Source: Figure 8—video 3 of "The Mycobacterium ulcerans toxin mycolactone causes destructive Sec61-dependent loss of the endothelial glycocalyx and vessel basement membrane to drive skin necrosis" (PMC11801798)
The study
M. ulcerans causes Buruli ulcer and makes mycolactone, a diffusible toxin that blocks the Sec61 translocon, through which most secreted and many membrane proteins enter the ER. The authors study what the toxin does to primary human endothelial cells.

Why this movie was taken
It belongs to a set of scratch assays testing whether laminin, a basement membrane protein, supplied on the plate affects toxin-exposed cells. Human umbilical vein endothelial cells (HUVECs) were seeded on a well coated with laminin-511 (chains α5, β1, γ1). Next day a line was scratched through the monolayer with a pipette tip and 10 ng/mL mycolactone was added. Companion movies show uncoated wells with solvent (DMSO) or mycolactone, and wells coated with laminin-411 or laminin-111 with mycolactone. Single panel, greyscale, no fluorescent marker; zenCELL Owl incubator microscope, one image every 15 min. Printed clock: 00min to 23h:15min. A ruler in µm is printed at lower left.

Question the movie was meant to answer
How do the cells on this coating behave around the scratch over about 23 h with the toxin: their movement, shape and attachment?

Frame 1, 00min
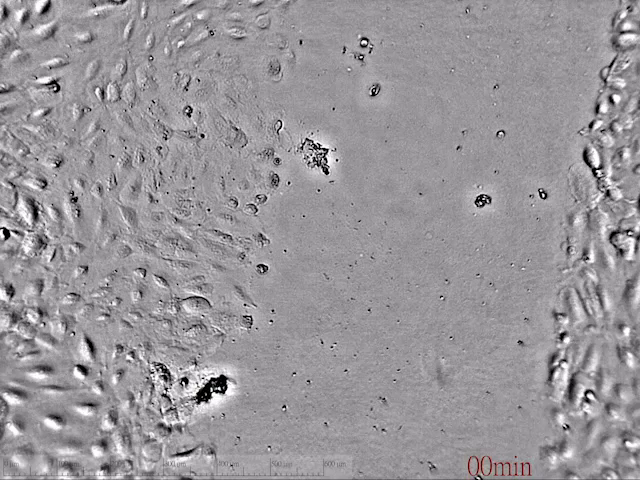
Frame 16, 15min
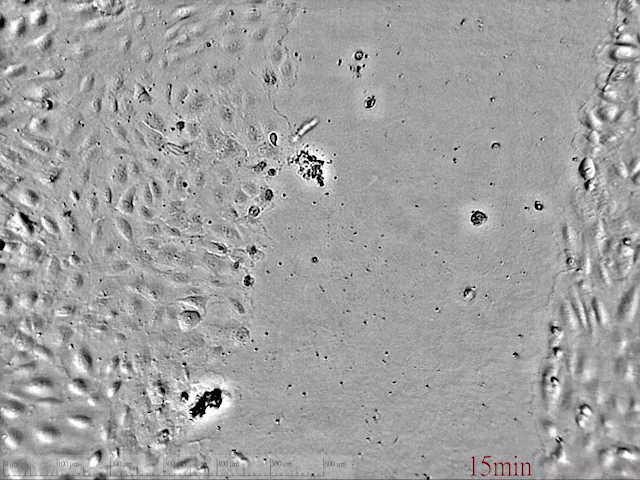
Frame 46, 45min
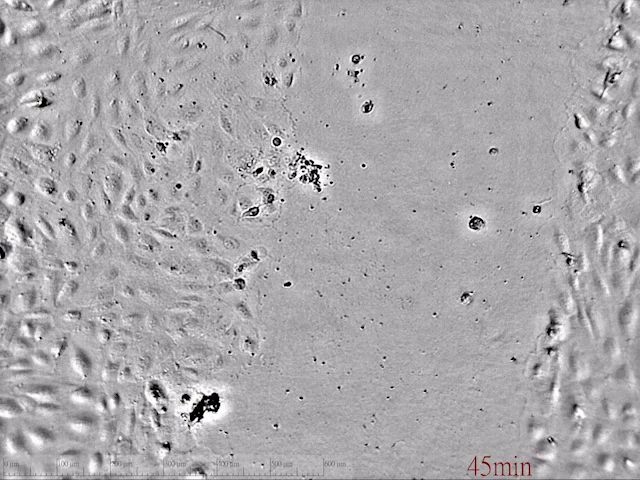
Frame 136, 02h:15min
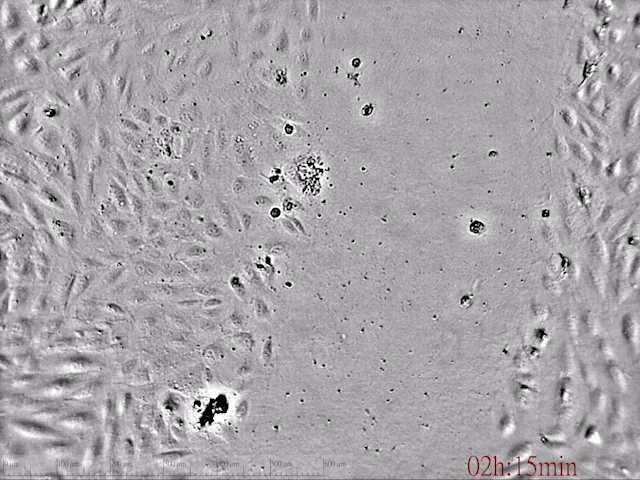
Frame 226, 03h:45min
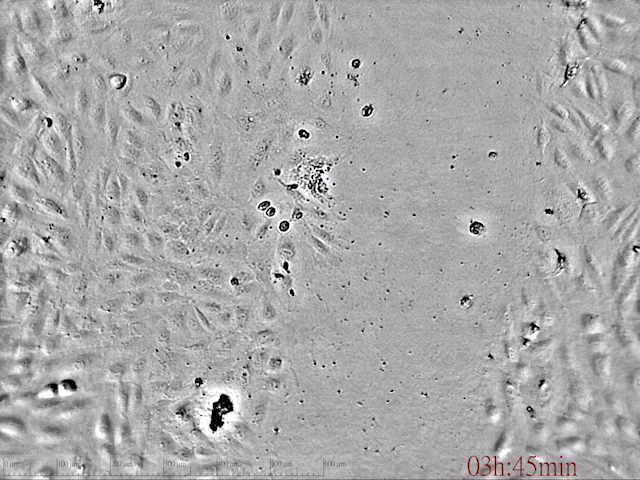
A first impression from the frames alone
Passive cargo reports a long-lasting, spatially split tissue flow: the lower sheet carries an aggregate about 300 µm while the mid-sheet clump hardly moves. Seen: the dark aggregate at the lower left margin travels into the former wound from the start to 22h30, covering about a quarter of the field width (roughly 300 µm on the scale used in the notes) and turning as it goes. It is still moving between 20h and 22h30, when the sheet has already broken into spindles. The granular clump in the same sheet ends only about 30-50 µm from its start. A small dark sphere in the upper wound drifts toward the upper edge by roughly 100 µm or more, mostly after 15 h. Because the clump stays put, stage drift cannot explain these different paths. Inference: cells under the cargo keep pulling coherently for over 20 h even with poor visible contacts, and flow diverges above and below the mid-sheet region where the knot later forms. The notes judged cohesion from shape and coverage; this is an independent mechanical readout, and the dark aggregate was hardly discussed.

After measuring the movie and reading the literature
Debris on toxin-treated cells: no split tissue flow
In one well, a lump of debris travels about 300 µm with toxin-exposed endothelial cells on laminin-511, matching the cells around it until about 14 hours, but a "stationary" clump stayed put while cells moved past it and a drifting sphere went against the average motion around it, so the three objects do not show a split tissue flow.

What could not be tested comes first: there is one well, one object of each kind, no depth view and no force measurement. What holds or pulls each object is therefore inferred.

Endothelial cells on laminin-511 were wounded and given mycolactone. The first reader used a travelling aggregate, a stationary clump and a rising sphere to infer more than 20 h of coherent pulling and a flow split above and below mid-sheet.

The displacements are largely real. The field shifts about 40 µm in the first 3 h, mostly in 45 min; one later landmark stays within a pixel to almost 23 h. After correction the aggregate covers about 300 µm by 22 h, though cropped from about 11 h. The sphere rises 109 µm after 15 h.

The comparison fails at the clump. It begins in open scratch, ahead of the sheet. After the field shift it is moved about 30 µm, and from 11 h it stays within a few pixels. Yet cells around it advance 75 and 38 µm in x and y at 2–9 h, much like those round the aggregate, 86 and 39 µm, and keep moving past it later. Tissue there did move; the clump did not report it. Attachment to the plate is the likeliest cause.

The aggregate does report local motion for a while. At 2–11 h it goes 140 and 91 µm against 151 and 68 µm for its neighbours (hourly r 0.74 and 0.61), and it still agrees at 11–14 h. It lags its neighbours before 8 h. After a pause it makes a second run of about 105 µm from 18.5 h; at 18–23 h x motion is +121 against -11 µm, on few windows. Late vertical steps still partly correlate (0.59), which speaks against full decoupling. Images show it hanging from thin processes with one spindle at its corner, so a tow by few cells is plausible, not shown.

The sphere moves against its average surroundings, but riding one cell is not excluded.

Velocity maps show early convergence and weak late divergence; laminin-411 and laminin-111 have similar late values. Correlation at 112 µm fades in 5 of 5 wells. None of 4 companion wells gave a trackable match.

The paper reports continued migration and plots counts in Figure 8D and supplement 4; I found no mention of debris. Carriage by crawling cells is known (PMC6364505). What remains is one case: a ride on the sheet, then perhaps a tow.

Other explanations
A. Coherent sheet traction on the aggregate for more than 20 h (first reader). For: about 300 µm travelled, agreement with neighbours to about 14 h, late y r 0.59. Against: pause 13–18.5 h, opposite x motion from neighbours at 18–23 h, sheet-wide velocity correlation at 112 µm falling from 0.19 to 0.02. About 10%.
B. Flow diverging above and below mid-sheet. Lower-minus-upper vertical velocity -3.4±1.2, -5.3±1.2, -2.0±1.2, then +4.6±2.1 µm/h (positive = diverging). For: the last window, 17–23 h, and the sphere's rise. Against: it converges before that; laminin-411 (+3.5±1.7) and laminin-111 (+2.7±1.8) are similar late. About 5%.
C. Stage drift: explains the first about 40 µm, not the later aggregate or sphere paths. Under 2%.
D. Aggregate floating or sliding freely throughout: contradicted by neighbour agreement at 2–11 h; possible in part later. About 5%.
E. Clump held by nearly immobile cells, or granules taken up by cells, rather than stuck to the plate: not excluded; it starts ahead of the sheet, which favours the plate. About 20%.
F. Sphere carried by one cell beneath or beside it: not excluded; the closest ring gives hourly y r 0.75 (8 bins), but those windows overlap the sphere itself and their net motion is 33 µm the other way.

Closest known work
Nearest opened: PMC6364505 (passages): crawling Dictyostelium cells pick up and carry particles, singly or, for cargo over ten times a cell's size, collectively. Same: adherent cells moving passive cargo. Differs: organism, deliberate cargo. Left as new: only one accidental example on toxin-treated endothelial cells, with a possible change from riding to towing.
PMC11801798 (source, passages and figures opened): same wells, continued migration; debris not measured.
PMC5691206 (passages opened): spreading monolayers take up particles on the substrate, those above about 5 µm not; bears on the overrun clump.
PMC8064576 (passages opened): two-phase endothelial scratch closure over 24 h; no tracer use in the passages read.
PMC9120158, PMC7075903 (search abstracts only, not opened): collective streams and velocity correlations in monolayers.

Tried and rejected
My first draft put the loss of agreement between aggregate and cells at 11–13 h; the final test moved it to after about 18 h, with 14–18 h unclear (10 steps: x +20 against +16 µm, y -9 against +19). I also called the sphere independent of nearby cells: on all windows it goes 109 µm up against 16 µm down, y r 0.22 (null 0.73), and on moving-only windows 18 µm down, but the closest ring gives r 0.75, contaminated by the sphere; so attachment to a single cell stays open. The earlier hourly y r of -0.54 came from a longer span with uncertain early positions.
Technical: dot tracking from frame 1 failed under the initial drift; the first clump tracker jumped objects after 12 h; the first aggregate threshold failed under the ruler overlay. Velocity correlation at 112 µm fades in all five wells: laminin-511 0.19→0.02, DMSO 0.21→0.04, toxin uncoated 0.09→-0.05, laminin-411 0.15→-0.01, laminin-111 0.30→0.01; 56 µm values not used because windows overlap. Blob lists in other wells were not linked into tracks.

